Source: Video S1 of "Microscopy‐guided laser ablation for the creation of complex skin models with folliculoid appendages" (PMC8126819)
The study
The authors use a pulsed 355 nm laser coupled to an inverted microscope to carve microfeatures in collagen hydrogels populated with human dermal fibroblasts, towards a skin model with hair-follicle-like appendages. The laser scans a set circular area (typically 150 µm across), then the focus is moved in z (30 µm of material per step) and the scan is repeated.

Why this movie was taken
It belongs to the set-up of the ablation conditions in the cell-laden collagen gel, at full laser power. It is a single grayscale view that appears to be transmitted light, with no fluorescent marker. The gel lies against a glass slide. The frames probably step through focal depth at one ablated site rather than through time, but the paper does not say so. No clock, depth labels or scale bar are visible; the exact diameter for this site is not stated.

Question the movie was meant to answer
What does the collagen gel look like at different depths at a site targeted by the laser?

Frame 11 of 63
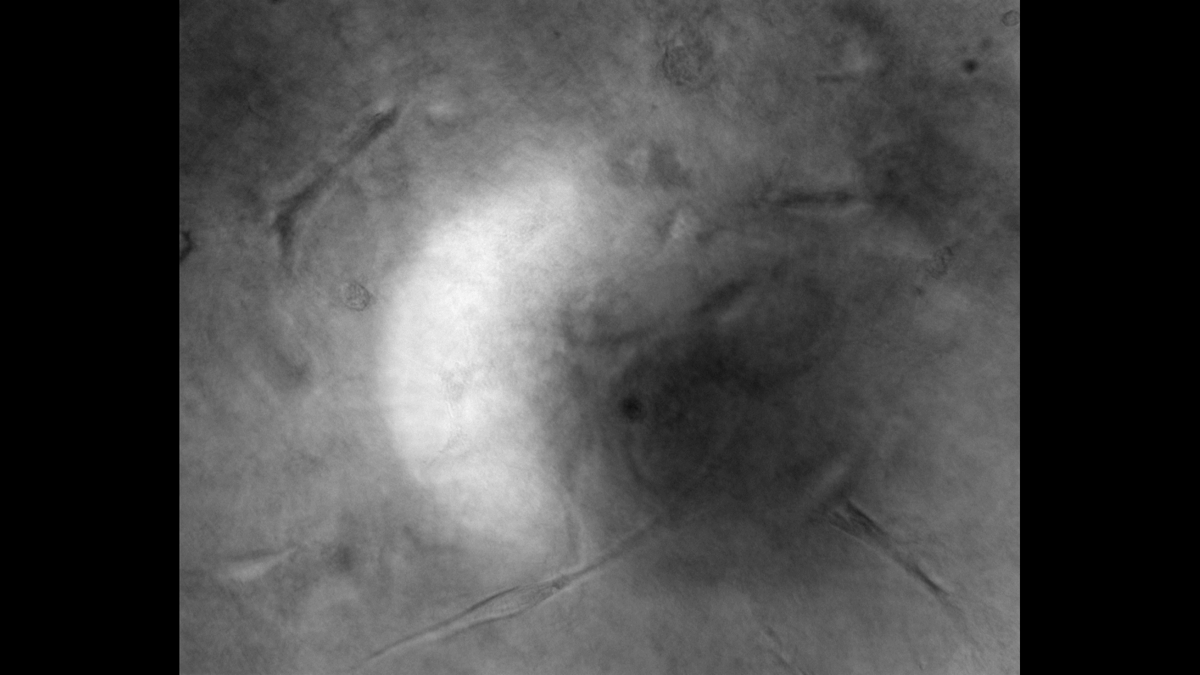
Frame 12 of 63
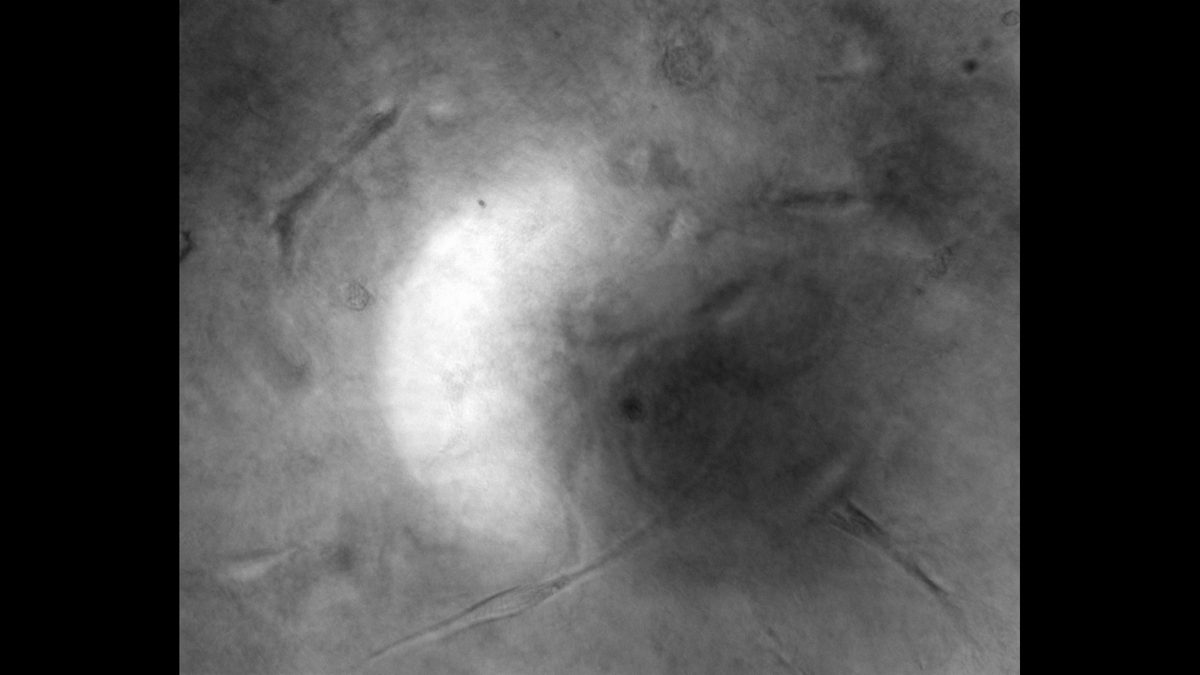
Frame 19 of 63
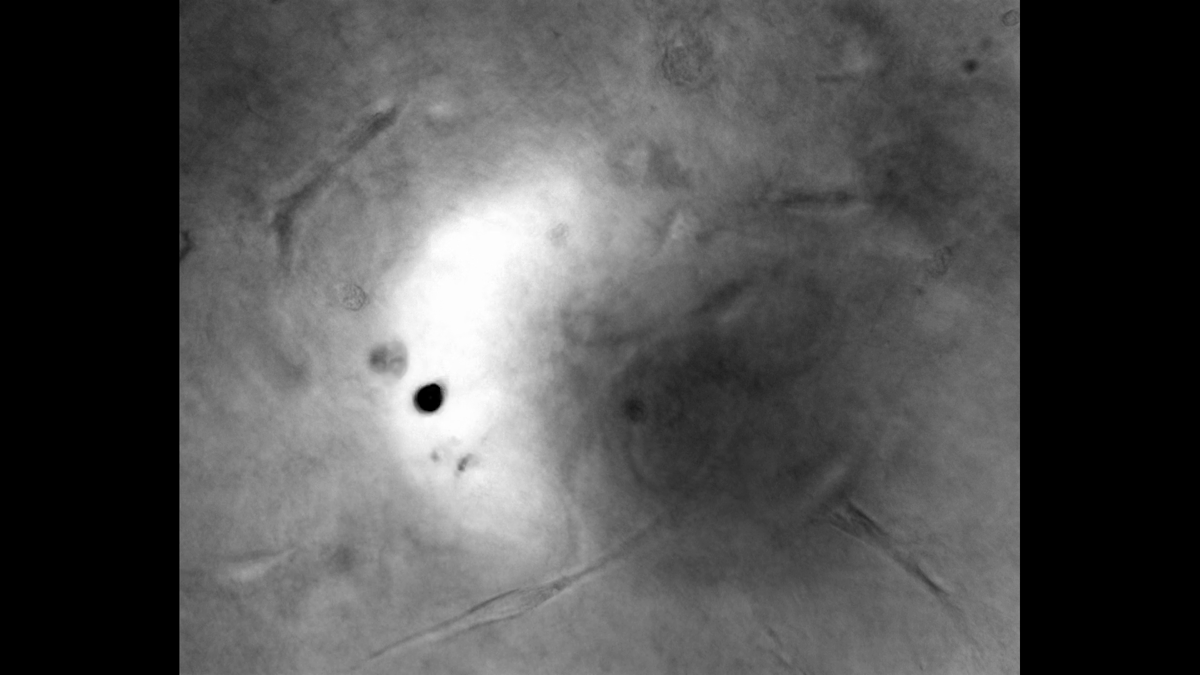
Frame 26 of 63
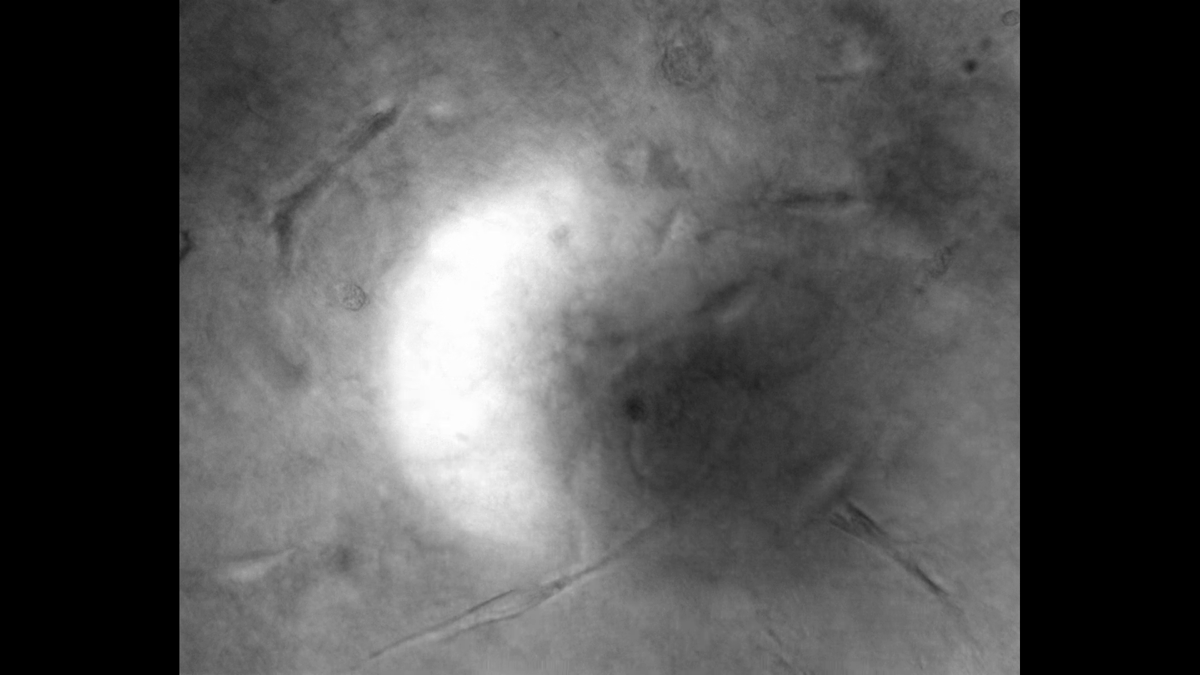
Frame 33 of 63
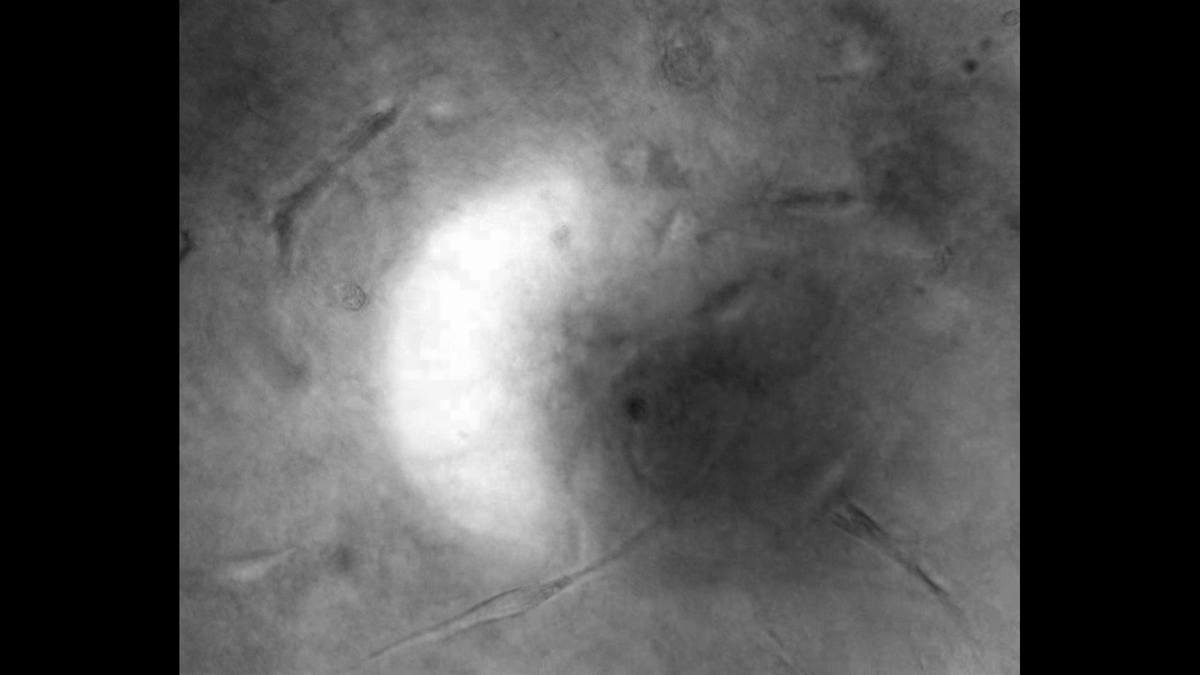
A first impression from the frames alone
Cutting appears only in a half-moon: the trapped gas may shield the rest of the layer from the laser. Seen: every fresh bubble in the sampled frames 12-19 lies inside the bright crescent, marching from its upper to its lower part. None appears in the dark half, although a small spot, an oblique strip and a cell process can still be resolved there. The mesh-like matrix at the crescent/dark border and the oblique strip look the same in frames 11 and 32. Established: a gas-liquid interface refracts and reflects light strongly, so it can spoil a laser focus. Inference: if the beam crosses the large bubble before reaching this plane, only the uncovered part of the gel would be ablated, giving a lopsided well. If the bubble instead lies beyond the focus, this explanation fails; then the scan may have been offset, the dark half may already have been damaged, or bubbles there may be too low in contrast to see. No note addresses this.

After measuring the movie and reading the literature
A trapped gas bubble may leave half uncut
In one movie of a laser drilling a pit into a collagen gel, fresh gas bubbles and gel recoil appear only in or beside the half-moon not covered by a large trapped bubble, although the laser's glow later moves over to the covered side, which suggests the trapped gas shields that side from the beam.

The causal claim rests on one site and cannot be tested here: no movie gives a matched site without the bubble, a scan outline or a power reading.

The observation itself holds. In frames 12-31 the view stays on one deep plane while the laser fires, then the focus travels to a large gas bubble at the pit mouth. All 21 of 21 listed fresh-bubble detections lie in the bright crescent, none in the dark half. A separate search of the dark half found only changes at one old spot. Darkness alone is not the reason: sharp pasted bubbles were recovered in at least 52 of 60 trials. But with 4 px blur the two smallest kinds were missed in every trial, while larger ones were found, so faint bubbles are not excluded.

Did the beam visit the dark half? A diffuse glow is strongest on the west in frames 14-20, then moves to the east and south-east in frames 21-31. The simplest reading is a raster crossing the circle. That the glow marks the beam is inferred; scattered light could contribute.

Gel mechanics mostly agree. During frames 11-20 the west gel moved 1.30 px outward and the near part of the dark half 0.84 px the other way. During frames 20-31 the east gel did not move (-0.02 px). Against my reading, the near part of the dark half moved a further 0.76 px then, and the spot there changed. Some light or weak cutting therefore reached its edge.

Geometry favours shielding. The construct is inverted on glass, the laser comes from below through the objective, and layers are cut from the glass upward; the paper puts bubbles between gel and glass. The bright disc in the bubble is sharpest toward the cut plane, as expected if the bubble is nearer the objective. Since 75% power cut nothing in this gel, moderate loss could stop cutting.

I put shielding at about 0.7. The main rivals are an already weakened dark half, cutting with hidden bubbles, and an offset scan.

The paper reports bubbles and leftover material but blames energy diffusion and particles; it does not describe shielding. Its half-filled deep sections (Fig. 1d) are compatible, not diagnostic. The nearest paper opened, on corneal flaps, already says trapped gas can leave laser cuts incomplete. What is left as new is one live example in collagen, where the bubble's dark zone matches the missing half. This is useful for gel carving and modest as biology.

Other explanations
(a) Scan offset or crescent-only mask, about 0.08. For: no outline is drawn. Against: glow moves to E and SE; Methods describe circular areas; the visible pit mouth fits a circle.
(b) Dark half already emptied or weakened by earlier passes, so little to vaporise, about 0.09. For: a pit lies nearer the glass; no bubbles. Against: dark half keeps texture and moves with its neighbours (match 0.95-0.96 over frames 11-20).
(c) Cutting happened there with bubbles too faint or blurred to see, about 0.09. For: blur test, 0.76 px shift at the west edge of the dark half. Against: larger bubbles would be seen, and the east gel did not recoil.
(d) Big bubble beyond the focus, shadowing only the lamp, about 0.02. Against: Methods geometry and focus order.
(e) Debris, scatter or uneven power without the bubble, about 0.02 as sole cause; this is the paper's general explanation for leftover material. Against: the uncut zone coincides with the bubble's dark zone.

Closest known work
Nearest opened: PMC9277786 (passages). In femtosecond LASIK, gas trapped in the corneal stroma can mislead or obscure laser tracks so that the flap cut is incomplete. Same: laser-made gas spoils later cutting. New here: in a collagen gel, one discrete bubble matches a half-moon of missing bubbles and one-sided recoil, seen live.
PMC12630036 (passages): femtosecond channels in collagen; cavitation makes width unstable; no shielding in passages read.
PMC9224315 (passages): long-lived bubbles promote channels in collagen microfibres; no shielding in passages read.
PMC4411458 (abstract only): gas bubbles in the anterior chamber, after which the excimer laser was unable to succeed; different setting.
PMC10893437 (abstract only): cavitation bubble limits laser ablation in liquids; beam splitting bypasses it.
PMC8126819 (opened): source paper.

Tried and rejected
A first displacement map was wrongly normalised and one script failed; both replaced by checks. Brightness ratios rejected as evidence of ablation: the dark half brightens with the beam on and the crescent saturates from frame 12. Loss of local contrast in the crescent not used because of saturation. The circle through the crescent arc (radius 187-189 px) is smaller than the mouth circle and was not used as the scan outline, so the scan outline at depth remains unknown. No power fraction is claimed from grey levels. My first claim that hidden bubbles were well excluded was narrowed after the blur test.

